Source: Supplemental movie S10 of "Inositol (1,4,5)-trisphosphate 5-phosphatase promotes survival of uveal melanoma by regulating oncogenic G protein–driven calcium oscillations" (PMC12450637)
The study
The authors examine INPP5A, a membrane-bound phosphatase that degrades IP3, the messenger that releases calcium from intracellular stores. They ask where it sits in cells, how lipid attachment affects it, and what it does to calcium signalling, mainly in uveal melanoma cells.

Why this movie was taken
HEK293 cells have their own Gq-coupled muscarinic receptors, which carbachol activates. Four panels, labelled in the frames: control (top left), INPP5A WT (top right), C408S (bottom left; candidate palmitoylation-site cysteine mutated) and C409S (bottom right; farnesylation-site cysteine mutated). The INPP5A forms are stably expressed with a FLAG tag, which is not fluorescent. The grey signal is Oregon Green 488 BAPTA-1, a dye that brightens when calcium rises. Live fluorescence imaging with a 10X objective at room temperature; the methods give 10 s between images. Carbachol (20 µM final) is added at 1 min (frame 6). No clock is printed; the scale bar's length is not stated.

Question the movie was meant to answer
How does calcium in individual cells behave before and after carbachol, and does this differ among the four panels?

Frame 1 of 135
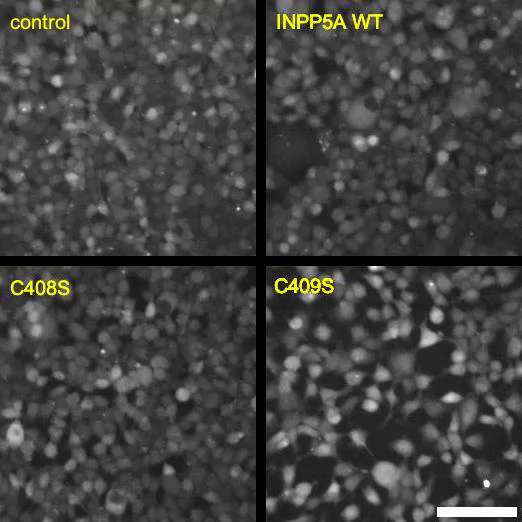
These HEK293 cells are about to be tested on how quickly they can destroy IP3. Carbachol will activate their own muscarinic receptors, and Gq then turns on phospholipase C, which cuts the membrane lipid PIP2 to release IP3. IP3 opens its receptors on the ER and calcium floods the cytosol, until SERCA and plasma-membrane pumps clear it; store-operated entry can sustain the signal. INPP5A removes IP3's 5-phosphate, leaving a product that no longer opens those channels. The mutants ask whether this brake needs its lipid anchors: C409S removes the farnesylation site, C408S the candidate palmitoylation site, so either may move the enzyme away from the membrane where IP3 is made.

No agonist is present yet, and most cells glow dimly to moderately, as expected near resting calcium, since Oregon Green BAPTA-1 binds calcium tightly enough to be visible at rest. A few brighter cells in every panel could have raised calcium, more dye, or be rounded and thicker; one frame cannot separate these. The C409S cells are sparser, with gaps and thin processes, and look brighter overall. Because the dye is not ratiometric, this does not establish higher resting calcium, so each cell's change from its own baseline is the fairer comparison.

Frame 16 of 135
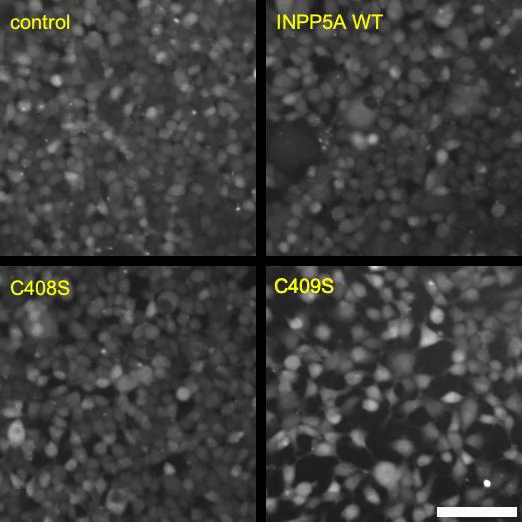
The cells are still near their resting calcium balance, with no coordinated rise in any panel and no single cell spiking. Most of the brighter cells in frame 1 are still bright, including the angular and spindle-shaped C409S cells. That persistence favours dye load or cell thickness over brief calcium spikes, although steadily raised calcium remains possible. All four fields fade smoothly, by roughly 3 to 9%, which bleaching explains more simply than falling calcium.

By the stated timing, carbachol should have been present for one to two minutes, yet muscarinic receptors usually drive IP3-mediated release within seconds of agonist reaching the cells. A short transient between these frames is excluded too, since the cells stay flat through every step. Control cells are quiet as well, so this silence cannot be credited to INPP5A. Probably the agonist has not yet reached effective concentration, or the frames do not map onto the stated times.

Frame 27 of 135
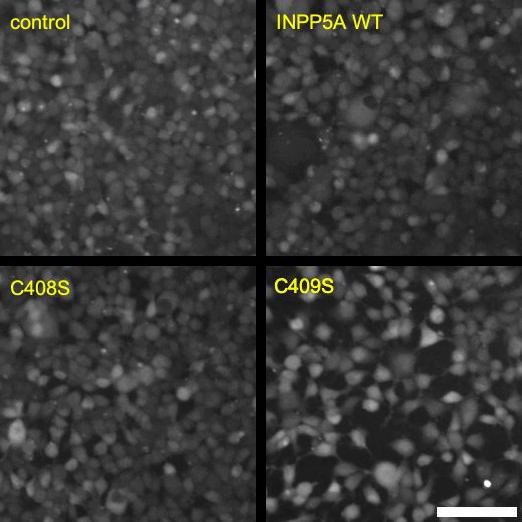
The cells in all four panels stay near rest, with no coordinated calcium rise and no cell flaring clearly above its own baseline. The same bright cells persist, including the triangular C409S cell and its rounded neighbour, which further favours dye load or thickness over spiking. Neighbouring cells dim together in every panel. C409S loses about 12%, part of it in one step soon after frame 17 that takes in the whole field and deepens toward one side, so bleaching plus a change in light or focus is more likely than a signalled fall in calcium.

On the stated schedule, carbachol would now have been present for two minutes or more. Intact muscarinic signalling should not stay silent that long, even in control cells. More probably effective agonist reaches these cells later than the schedule implies, or the frames do not map onto it. These frames therefore probably extend the unstimulated baseline, and they do not yet test how WT or mutant INPP5A limits IP3.

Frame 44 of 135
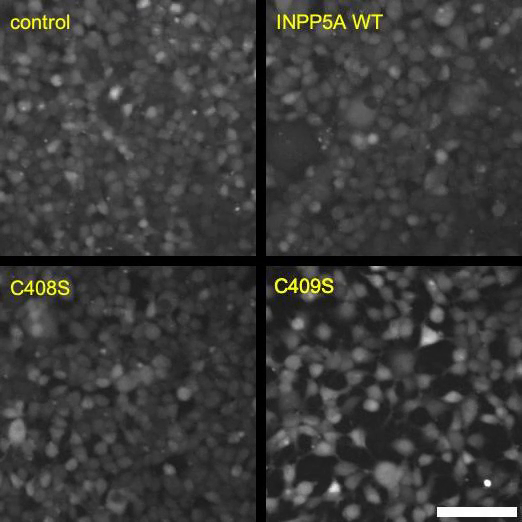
The C409S cells respond first, and almost together, as a carbachol response should look. At frame 29 the control, WT and C408S fields all brighten in one step, gaps included, and C409S dims toward one side. A disturbance shared by all four recordings is probably the injection itself, not calcium. By frames 30 to 33, about 60% of C409S cells have risen, typically by about a quarter, so many cells cross the IP3-receptor threshold at once and ER calcium pours out. Pumps clear it within a few frames, and some cells fire again, including the triangular cell near frames 35 and 44. Dye load or thickness therefore does not explain all of that cell's brightness.

Control cells begin about 12 frames later, near frame 41, in a band at one side of the field, and by frame 44 about a fifth have risen. Starting from one side suggests agonist spreading in. With delivery differing between recordings, the delay says little about INPP5A. C408S cells stay silent and in WT only one cell flashes clearly, as expected if farnesylated enzyme keeps IP3 below threshold and C409S cannot.

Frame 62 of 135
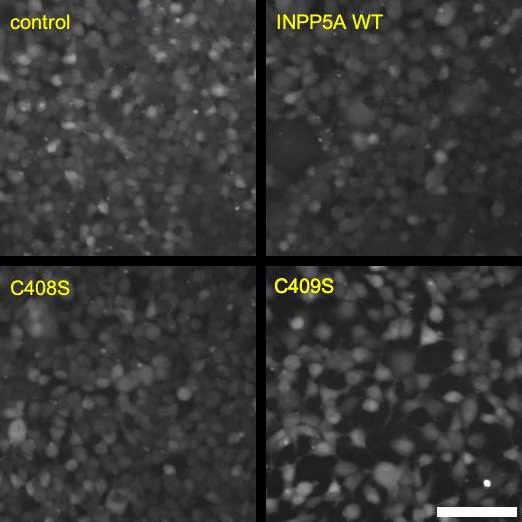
The control cells have now been recruited across the whole field. Activity that began at one side reaches the far side by about frames 45 to 54, and about three quarters of the cells fire at least once in this interval. Recruitment from one side fits carbachol arriving there first, although calcium or a messenger passed between neighbours could add to it. Once started, each cell releases and clears calcium on its own schedule, so only 15 to 20% stand high at any moment. The cell that stood out at frame 44 fires repeatedly, so it is oscillating and not simply relaxing.

C409S moves the other way. Only about a quarter of its cells still spike, among them the triangular cell near frame 56 and a group near the lower edge. Falling IP3 drive, receptor desensitisation or residual enzyme activity could explain this.

The WT field brightens twice, but gaps and cells change together, so this is background light. One WT cell rises again near frame 57, and C408S shows no spikes. Control cells are only slightly brighter, so dye signal cannot explain the silence, although receptor level or cell health might.

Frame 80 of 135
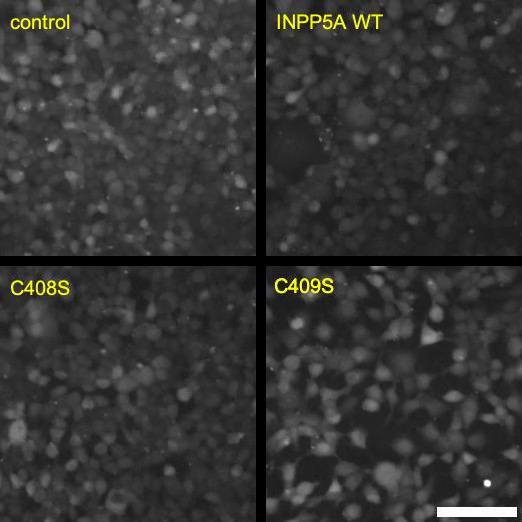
The control cells are oscillating. About three quarters of them fire in this interval, most more than once, and many have already fired several times. Intervals between peaks are mostly 3 to 8 frames, roughly 20 to 50 s if successive images are 10 s apart. That is close to the sampling limit, so faster spikes could be missed. Neighbours stay out of step.

In other cells, moderate steady IP3 gives this pattern: cytosolic calcium first promotes and then shuts IP3-receptor opening, pumps reset it, and the cycle repeats. HEK293 cells lacking STIM1 and STIM2 also oscillate under 10 µM carbachol, with patterns that differ from cell to cell (PMC12341962). The control cells are therefore probably under sustained muscarinic IP3 drive.

About one C409S cell in seven still spikes. One near the lower edge fires about every 6 frames, so a minority keeps a control-like rhythm. WT shows no clear spikes. In C408S one cell rises briefly near frame 77; the wider brightening a little earlier includes the gaps, so it is not calcium.

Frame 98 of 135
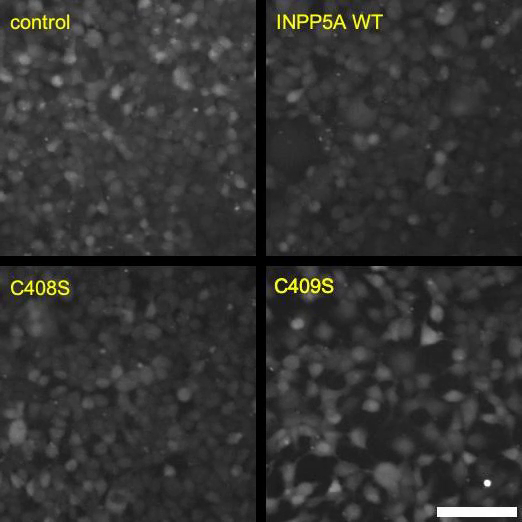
The control cells are still releasing calcium out of step. Several cells in the middle of the field that were bright at frame 80 have fallen back toward their neighbours, while others, mostly in the upper half, have brightened, including a large cell toward the upper right. The set of active cells changes while the field as a whole declines only slowly, so each cell's IP3 receptors and pumps cycle on their own clock. About 70% still fire in this interval, though the rises are smaller than early on. Activity lasting this long needs continued IP3 supply and refilling ER stores, probably aided by store-operated entry.

WT cells remain quiet. The single active C408S cell rises again near frames 84 and 90, showing that release can still break through in an occasional cell, perhaps one with little enzyme. C409S mostly fades, but a minority keeps spiking, including cells near the lower edge. Its gaps brighten near frame 90 with the cells, so that shift is not calcium. Continued spiking in only some C409S cells could mean that unfarnesylated enzyme retains some IP3-degrading activity, though weaker receptor drive or sparser growth could also explain it.

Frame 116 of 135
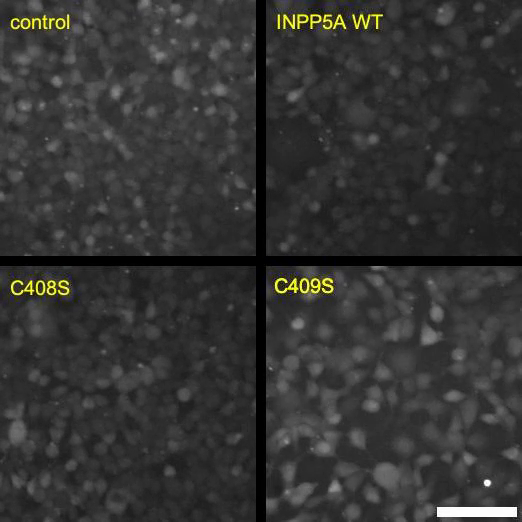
The control cells' calcium activity is easing slightly. Several cells that were bright at frame 98, mostly in the upper part of the field, have relaxed toward their neighbours, including the large cell toward the upper right. About 60% of cells still fire in this interval, against about 70% in the last, and their rises are a little smaller. Receptor desensitisation or partly depleted ER stores would lower release in this way, and dye bleaching makes small spikes harder to see. Cells in the upper half fire about twice as often as those in the lower half.

INPP5A WT and C408S cells remain without clear spikes, dimming slightly. C409S looks brighter overall from about frame 113, but the cell-free gaps brighten along with the cells, so this is more likely background light than a late carbachol response. Against that background a few C409S cells near the lower edge still spike, one of them near frame 116, while the triangular cell shows at most a slight rise. A small minority of C409S cells therefore keeps cycling calcium.

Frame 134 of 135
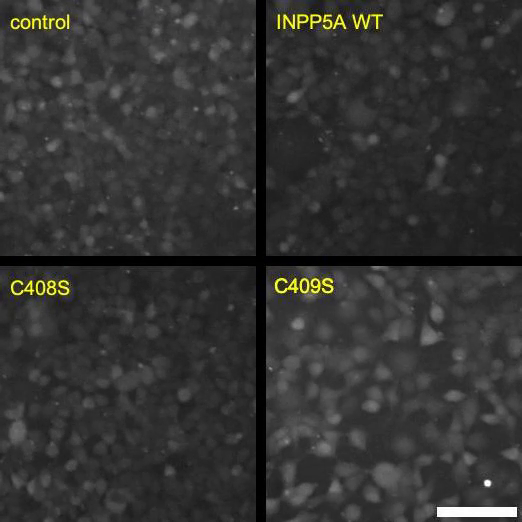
The control cells remain active but less so. Fewer than half fire in this interval, and their rises are smaller than at any earlier stage since onset. This continued easing fits falling IP3 drive, desensitised receptors or partly emptied ER stores, though bleaching also lowers the whole field and hides small spikes. Activity is about three times more frequent in the upper half of the field.

INPP5A WT and C408S cells stay quiet. The C409S field dims and then brightens again late, with cell-free gaps changing alongside the cells, which strengthens the case for changing background light. A few C409S cells near the lower edge still spike, up to about frame 126.

Since frame 29, control cells have been recruited from one side and have oscillated, most C409S cells have fired together and then mostly quietened, and WT and C408S have shown only isolated events. That fits IP3 breakdown at the membrane needing the farnesylation site and not Cys408. The grouped onsets make this probably a carbachol response, though its timing does not match the stated addition, and enzyme expression levels are unknown.

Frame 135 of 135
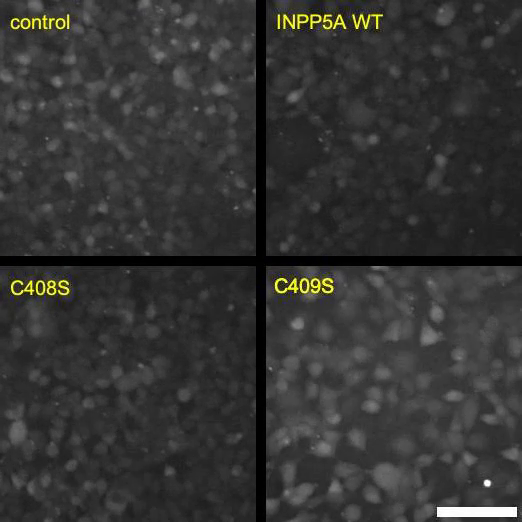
The control cells are still exchanging calcium activity at the very last step. A cell toward the right edge and several in the upper half brighten by about 10 to 20%, while a cell nearer the centre and several in the lower half dim. Neighbours moving in opposite directions argue against a lamp or focus change, so IP3 receptors in some cells are probably releasing ER calcium while pumps clear it in others. About a tenth of the cells brighten, so the oscillation has weakened without ending, though one step cannot show whether these changes are full spikes.

INPP5A WT and C408S cells show no clear rise, which remains consistent with IP3 being held below threshold. The C409S field brightens as a whole, gaps included, and no cell flares above it, so this step gives no sign of renewed release. The late control activity sharpens the contrast with WT and C408S, while C409S resembles control more in its early, widespread firing than in its late quiet.

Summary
HEK293 muscarinic receptors act through Gq and phospholipase C to make IP3, which opens ER calcium channels. Pumps then clear the calcium, while INPP5A limits the signal by destroying IP3. The file repeats about every third image, so it holds about 90 distinct ones, or about 15 min at 10 s each. No panel responds in frames 1–28. At frame 29 (about the 20th image) all four fields shift in one step, gaps included in three of them, probably because of the injection. In C409S about 60% of cells then rise together at frames 30–33. Control cells start near frame 41 at one side of the field, and by about frame 54 activity has crossed it. About three quarters of control cells then fire out of step, mostly 3 to 8 frames apart, because IP3 receptors probably open, inactivate and reset under sustained IP3. Control activity weakens but lasts to frame 135. C409S falls to about a quarter of cells by frames 45–62, and a few oscillate until about frame 126. WT and C408S stay nearly silent apart from isolated cells while they bleach.

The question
The movie largely answers it. Before frame 29 single cells are quiet in every panel. Afterwards most control and C409S cells release calcium, while almost none do in WT and C408S, where rises of 15% would have been seen. This fits farnesylated INPP5A suppressing receptor-evoked IP3 signals without needing Cys408, with C409S losing most of that brake. C409S is not identical to control: its response starts earlier, is more synchronous and fades sooner, which could reflect residual enzyme activity, agonist delivery or sparser growth. Two limits remain. The response follows frame 29, not the stated frame 6, so either the timing or the delivery differs from the description. Enzyme expression and receptor levels are also unknown; FLAG staining and a catalytically dead control would help most.

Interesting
First, control recruitment starts at one side: by frame 45 over half the cells in the nearest third have fired, against a tenth in the farthest. Agonist spreading in is the likeliest cause, with cell-to-cell signalling possible. Confidence is high for the pattern and moderate for the cause; perfusion with a tracer dye, or blocking gap junctions, would separate these. Later activity is also stronger in the upper half, perhaps from receptor level, cell state or illumination.

Second, the C409S minority that persists is rhythmic, with one cell near the lower edge firing about every 6 frames from 54 to 90, and a single C408S cell rises near frames 77, 84 and 90. These could be cells with little enzyme. Confidence is high for the events and low for the cause; calcium imaging followed by FLAG staining of the same cells would test it.

Third, C409S gaps brighten near frames 113–118, darken by about 127 and brighten again to 135, and WT and C408S gaps show similar passing shifts. Reversal argues against steady dye leak and for changing stray light or focus. Confidence is moderate; imaging a cell-free well on the same schedule would test it.

